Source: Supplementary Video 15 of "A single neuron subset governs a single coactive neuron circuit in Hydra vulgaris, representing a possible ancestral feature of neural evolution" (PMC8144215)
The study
The authors make transgenic Hydra vulgaris (strain AEP) that express the calcium sensor GCaMP6s in neurons defined by neuropeptide Hym-176 gene paralogs, and film living polyps to relate the activity of these neurons to body movement.

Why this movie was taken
It belongs to the part on the body-column neurons and their response to light. It shows one Hym-176B::GCaMP animal; this reporter marks a neuron subset in the ectoderm of the body column. GCaMP signal (grey, brighter when calcium rises) is excited with blue light, which is also the light stimulus. No procaine treatment is mentioned. Single panel, fluorescence dissection microscope; in the general method the animal lies between two glass slides with a 0.1 mm spacer. Playback is 4 x real time. The general recording rate is 30 ms per frame, but the rate for this file is not stated. No clock or scale bar is visible in the frames supplied; whether the light was attenuated by a filter is not stated.

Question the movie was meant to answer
Under blue light, where and when does GCaMP signal change in the animal, and how does this relate in time to any change in body shape?

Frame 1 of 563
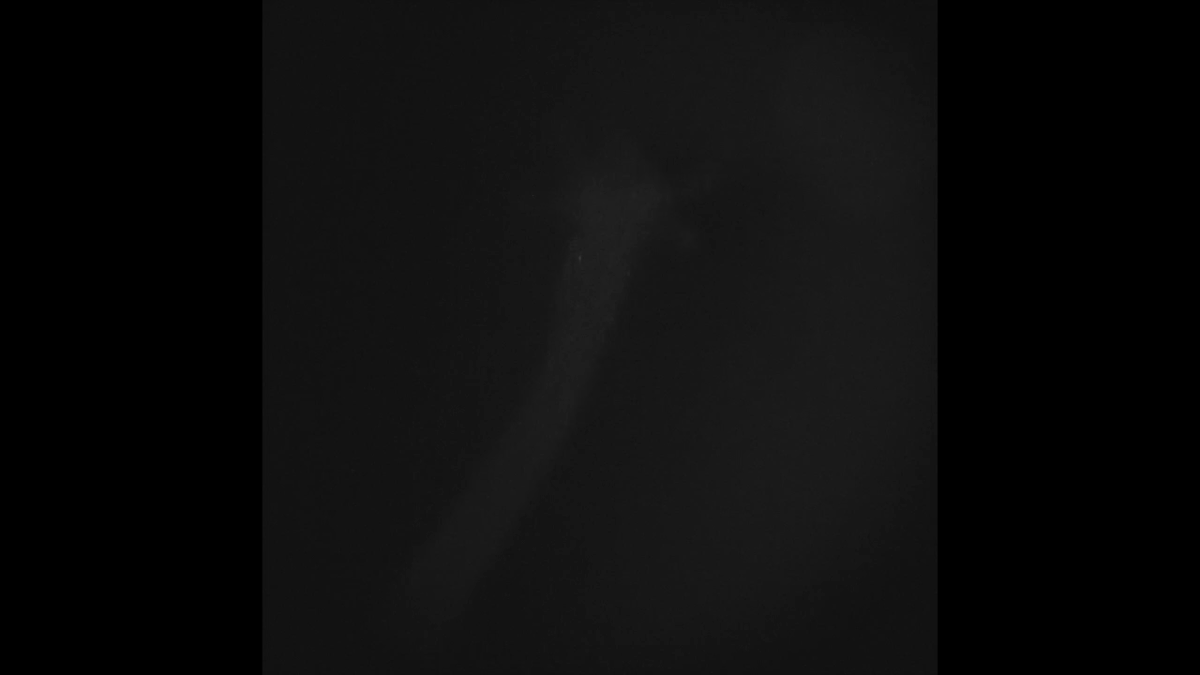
The animal is a Hydra polyp, a tube of two epithelial layers around a gut cavity, controlled by a diffuse nerve net with no brain. Its epithelial cells are also its muscle: ectodermal cells carry lengthwise contractile fibres that shorten the column, while endodermal fibres run around it and help narrow and lengthen it. The reporter marks Hym-176B neurons in the body-column ectoderm, and GCaMP6s brightens as calcium enters during firing. In earlier Hydra imaging, body-column neurons fired together with each contraction pulse, so this subset is a plausible driver of shortening. Hydra has no eyes but responds to light, probably through opsin-expressing cells. Here the blue excitation is also the stimulus, so there may be no true dark baseline.

The polyp now appears relaxed and extended: the column is long, slender and gently curved, widening at one end where faint side projections are probably tentacle bases. Its neurons show no widespread calcium rise, since the column is only faintly and diffusely visible, apart from one tiny bright point on the flank below the head, perhaps a single active neuron or just a fluorescent speck. Weak excitation could also contribute to the dimness, so a quiet net is likely but not proven.

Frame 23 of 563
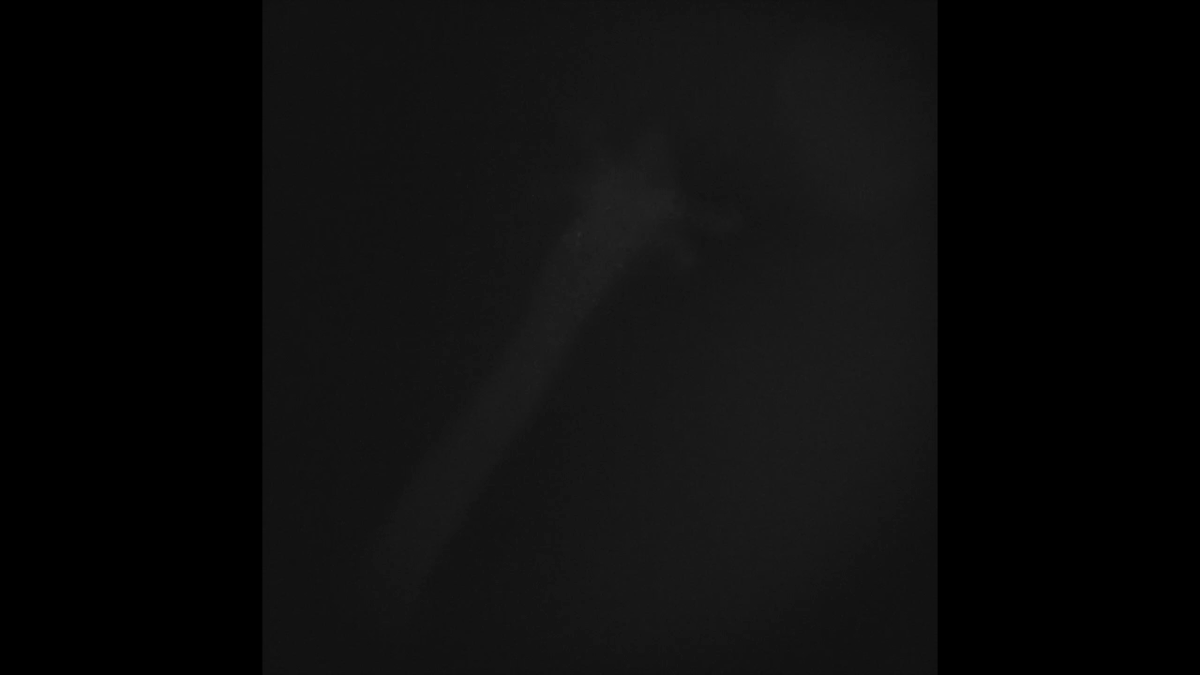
The polyp is changing its posture without contracting. The gentle mid-body curve straightens, the lower column and foot end swing sideways, and the bending is now concentrated just below the head. The column stays about as long and slender as before. The change builds gradually, unlike the rapid, whole-column shortening of a contraction pulse. Uneven tension in the lengthwise ectodermal fibres on opposite flanks could bend the tube this way, though drift of a poorly anchored foot between the slides might add to it.

The Hym-176B neurons show no widespread calcium rise during this movement, so any muscle activity behind it probably does not need synchronous firing of this subset; weak signals could still go undetected. The bright point below the head moves with the flank, which argues for something in or on the animal, and it fades. That could be calcium falling in one neuron, or the point turning away or leaving focus.

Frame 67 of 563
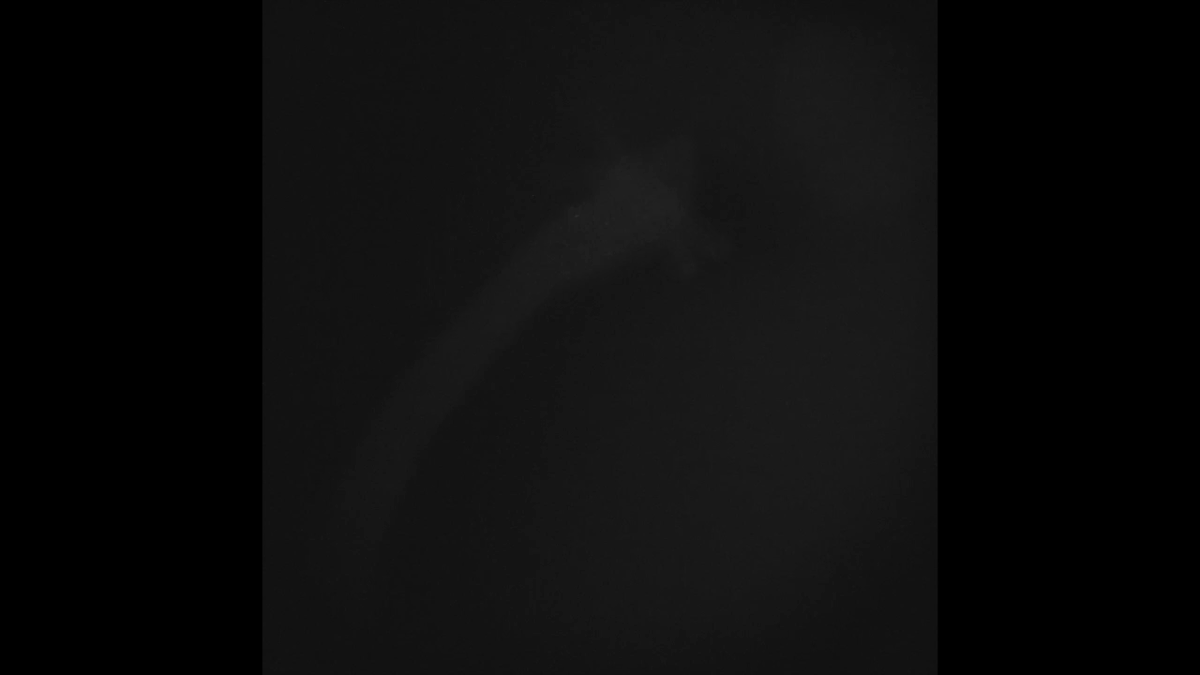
The polyp is still slowly bending, and what was a local bend below the head has become one smooth arc along the column. The bend first deepens in the upper column and then draws in the lower part, while head and foot stay roughly in place. The column remains long and slender, so the animal is not contracting. In a fluid-filled tube, ectodermal fibres shortening along the inner flank while the outer flank stretches would give this shape, and such graded, one-sided tension is my best guess. The smooth spread along the body makes passive foot drift less convincing as the whole explanation.

The Hym-176B neurons still show no detectable calcium rise, on either flank. In other Hydra imaging, sideways nodding went with a small neuron group below the tentacles, and slow epithelial calcium activity accompanied bending; this reporter would probably miss both. The point on the outer flank persists, barely visible, without flashing, so a fluorescent speck remains as likely as an active neuron.

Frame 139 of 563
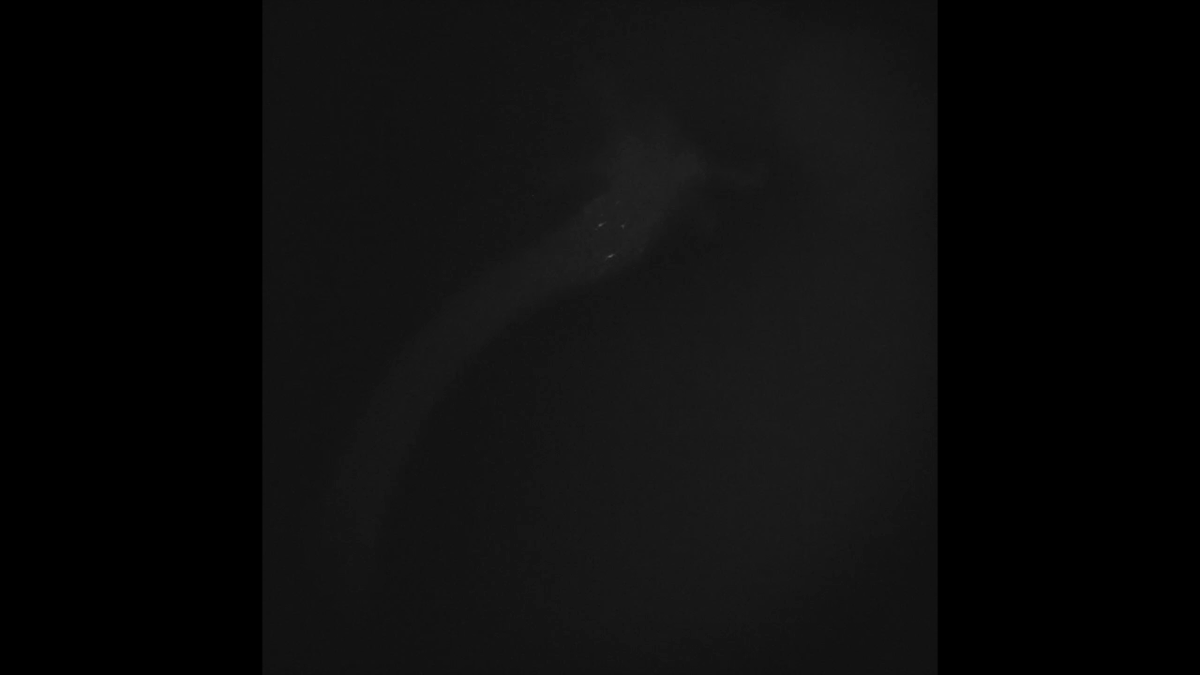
A few Hym-176B neurons are now becoming visible in the upper column, while most of the subset stays silent. The point on the outer flank brightens first; a second then appears near the opposite flank, with fainter ones nearby. By now three stand out, and two are elongated like small neuron cell bodies with short processes, so a fluorescent speck looks less likely than I suggested earlier.

The first cell shifts from the flank edge onto the visible face, as if the column is rolling, so turning into view or focus could explain part of the brightening. Calcium rising in these few cells is the other explanation, but they stay lit rather than flashing together, so this is not a coordinated burst.

The polyp does not contract: the column below stays long and slender while the part just under the head broadens and bends the other way, giving a shallow S. Scattered signal in this subset can evidently occur without whole-body shortening.

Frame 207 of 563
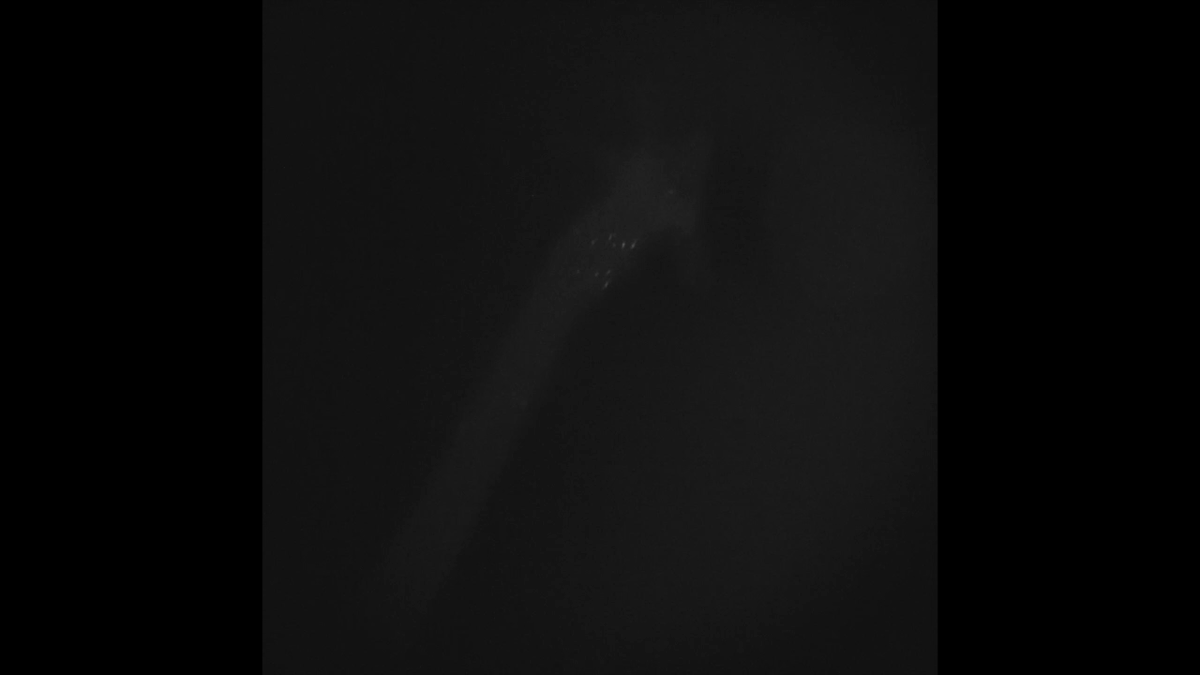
More Hym-176B neurons become visible, but only in one patch of the upper column. About three visible cells become roughly ten over successive moments, in two neighbouring clusters. They stay lit rather than pulsing together, so calcium may be settling at a higher level in this local group; a synchronous burst would light the column at once. Blue light could be driving this slow rise. However, the patch also drifts toward one flank as cells appear, so rolling or improved focus could be revealing cells that were already fluorescent.

The polyp does not clearly contract. The long arc first straightens while the neurons accumulate, then the head end tips toward the flank carrying the patch and moves somewhat footward. The two clusters draw slightly closer as that flank becomes the inside of the bend, which fits local shortening of ectodermal fibres. Whether these neurons drive that bend is a guess, because they were lit well before it.

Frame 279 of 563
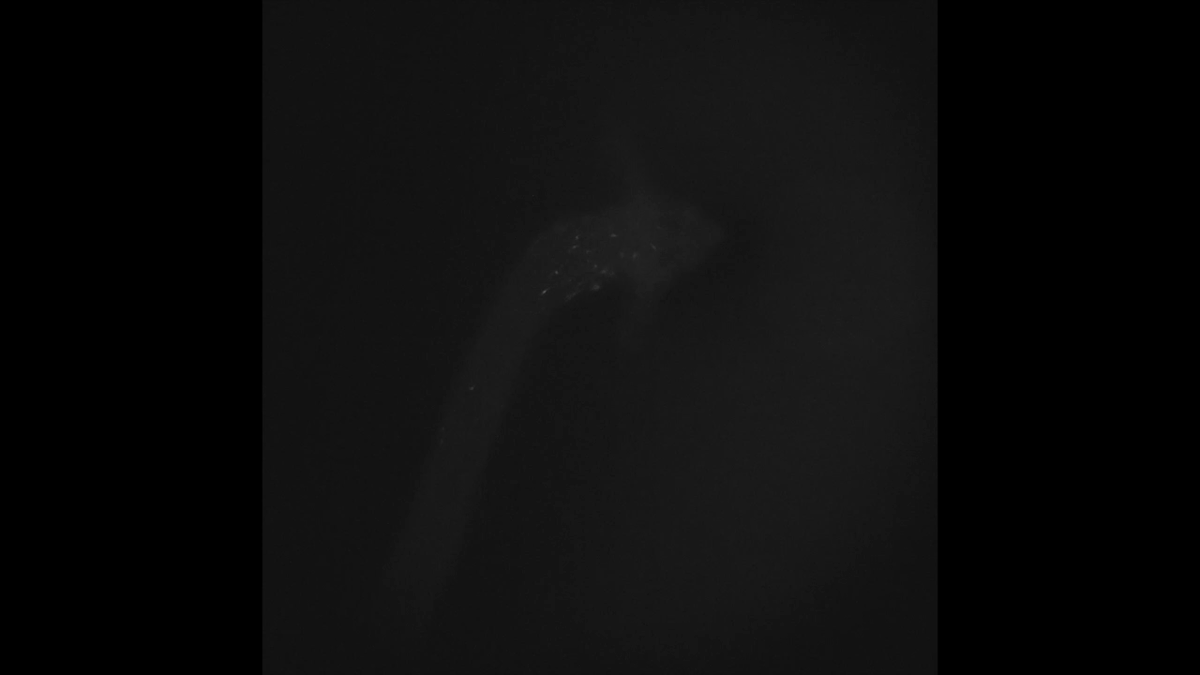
The polyp strengthens its local bend without contracting: the upper column folds over until the head lies almost at a right angle to the rest, while the column below keeps its length and width. The bend builds mostly early, then nearly holds. Ectodermal fibres shortening along the inner flank remain the likeliest cause, and the two neuron clusters crowd together there into one patch.

About ten visible Hym-176B neurons become roughly twenty, from the bend up to the tentacle bases, with one or two isolated cells in the mid-column. They do not change together: the pair brightest at first dims while a cell at the patch's footward edge brightens, so calcium may be shifting independently in single cells. However, several newcomers enter at the inner edge, and a faint mid-column point seems to cross toward the outer flank. This suggests the column is rolling, so much of the increase may be cells turning into view. Whether the blue light adds to it is unresolved; no synchronous burst appears.

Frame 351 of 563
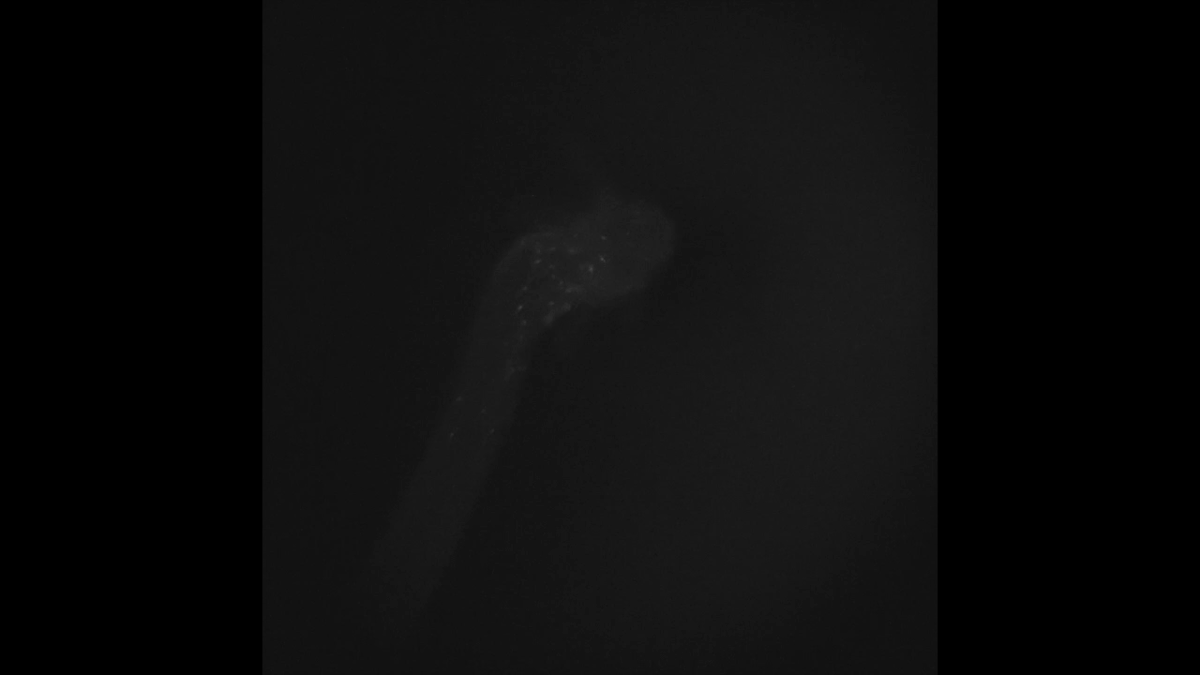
The Hym-176B neurons dim together for most of this interval and then brighten together within about ten frames, the first shared calcium pulse so far. Cells in the upper-column patch fade to a few faint points by about frame 335. From 337 the patch and the outer flank of the bend light up, roughly twenty-five to thirty cells are visible by 347, and separate mid-column neurons sharpen slightly later. Rolling poorly explains so fast a rise in cells scattered across the bend, so synchronous calcium entry is the better reading, although a focus change could add to it. The lower column stays dark, so this pulse appears restricted to the upper and middle column.

The polyp has already drawn in and rounded its head end while the neurons were dim, so that slow movement did not need the pulse. The column beneath the bend behaves differently. The distance between a mid-column neuron and the patch holds steady through the dimming, starts to fall at about frame 340, just after the brightening begins, and loses about a tenth by the end of the interval, while the column there becomes about 15% wider. Lengthwise ectodermal fibres shortening around gut fluid would do both, so this looks like the first, modest contraction pulse, with the neurons leading it by a few frames.

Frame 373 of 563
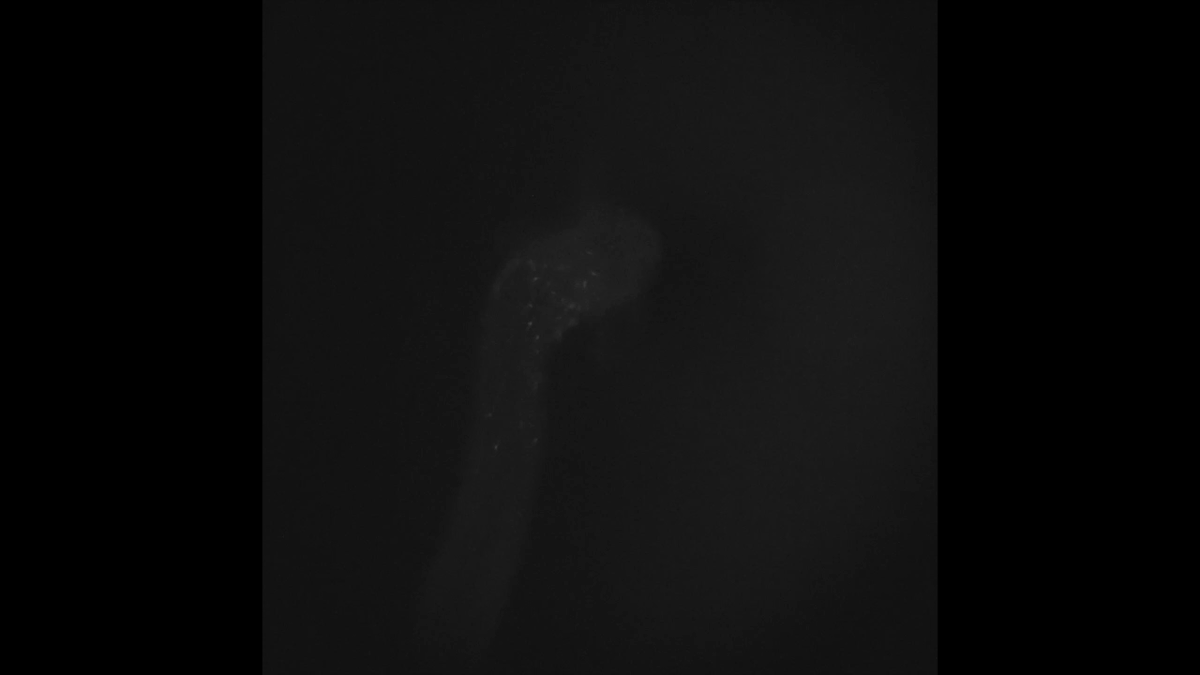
The polyp goes on shortening slowly while it swings its column beneath the bend. The lower column and foot end move toward the side the head faces, while the head holds nearly the same direction, so the bend closes further. At the same time mid-column neurons creep about a tenth closer to the patch at the bend and the column becomes about a tenth wider. Tilt alone would not thicken the tube, so lengthwise ectodermal fibres are probably still under tension, with a stronger pull on the inner flank; drift of a loosely attached foot may add to the swing.

The Hym-176B neurons show no new shared rise. The same cells stay visible in the patch and the mid-column, but their summed signal declines steadily by about a fifth, which fits calcium, or the slow GCaMP6s signal, decaying after the recent pulse. One cell on the inner flank fades and returns while its neighbour stays lit, so single-cell changes or small focus shifts are superimposed. Slow shortening therefore continues without renewed firing that this reporter can show. The lower column remains silent.

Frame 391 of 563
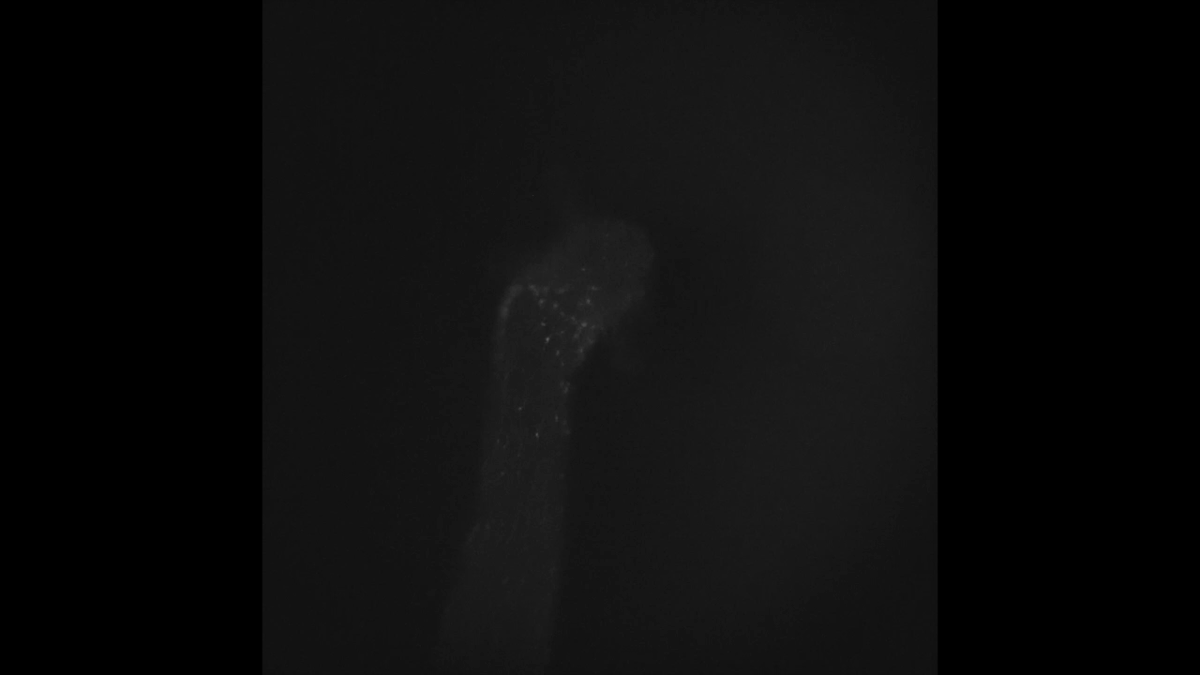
The polyp now contracts quickly along its column, and the Hym-176B neurons produce a second, larger shared calcium pulse. At first the lower column keeps swinging toward the side the head faces and shortening only slowly. From about frame 383 the mid-column neurons approach the patch at the bend roughly three times faster, losing over a fifth of the remaining distance by the end of the interval, and the column thickens further. Ectodermal fibres shortening lengthwise in a fluid-filled tube would do both.

The neuronal rise is abrupt: summed signal about doubles within three frames and then climbs more slowly. It starts in the patch and along the outer flank of the bend, reaches the column just below within a frame or two, and builds last in the previously dark lower column, where faint points and fine lengthwise streaks, probably neurites, emerge. This suggests recruitment from the head end toward the foot, although lower cells could also be moving into focus. Brightening and faster shortening begin within about a frame of each other, so their order cannot be told here. The pairing fits this subset driving contraction. Blue light may be the trigger, but it has presumably been on throughout, so the delay is unexplained.

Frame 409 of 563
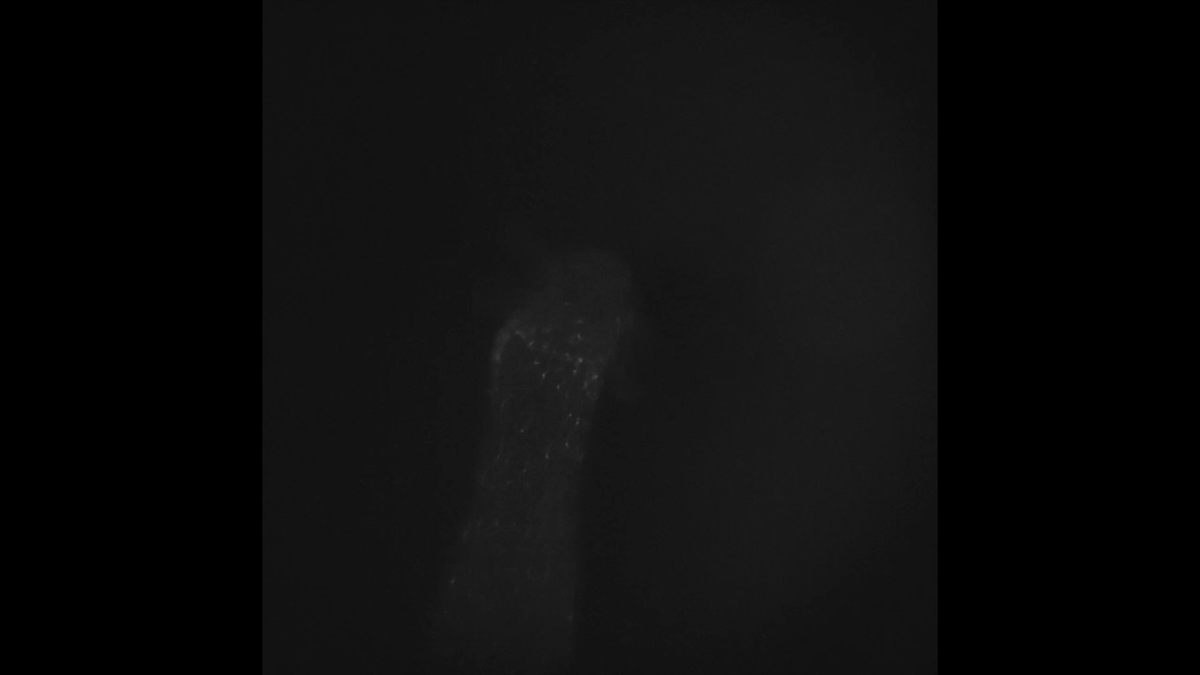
The polyp keeps contracting, and the whole visible column now takes part. The head and bend are drawn steadily footward, mid-column neurons move closer to the patch lengthwise but farther apart crosswise, and the column thickens well down toward the foot. This matched shortening and widening of the tissue rules out simple drift as the whole explanation and fits lengthwise ectodermal fibres shortening around trapped gut fluid. The notch under the head also opens, so tension is probably now shared by both flanks rather than bending one side.

The Hym-176B neurons reach the peak of the pulse early in this interval, at about frame 397, and their summed signal then falls by roughly 15% while the column is still shortening. The patch, mid-column cells and faint lower-column points all stay visible, with a few more points near the lower flanks that could have moved into view or focus. Movement outlasting the calcium peak fits muscle that keeps developing tension after a firing event. Slow GCaMP6s decay would keep the cells lit whether or not the neurons are still firing, so the glow is not evidence for sustained drive.

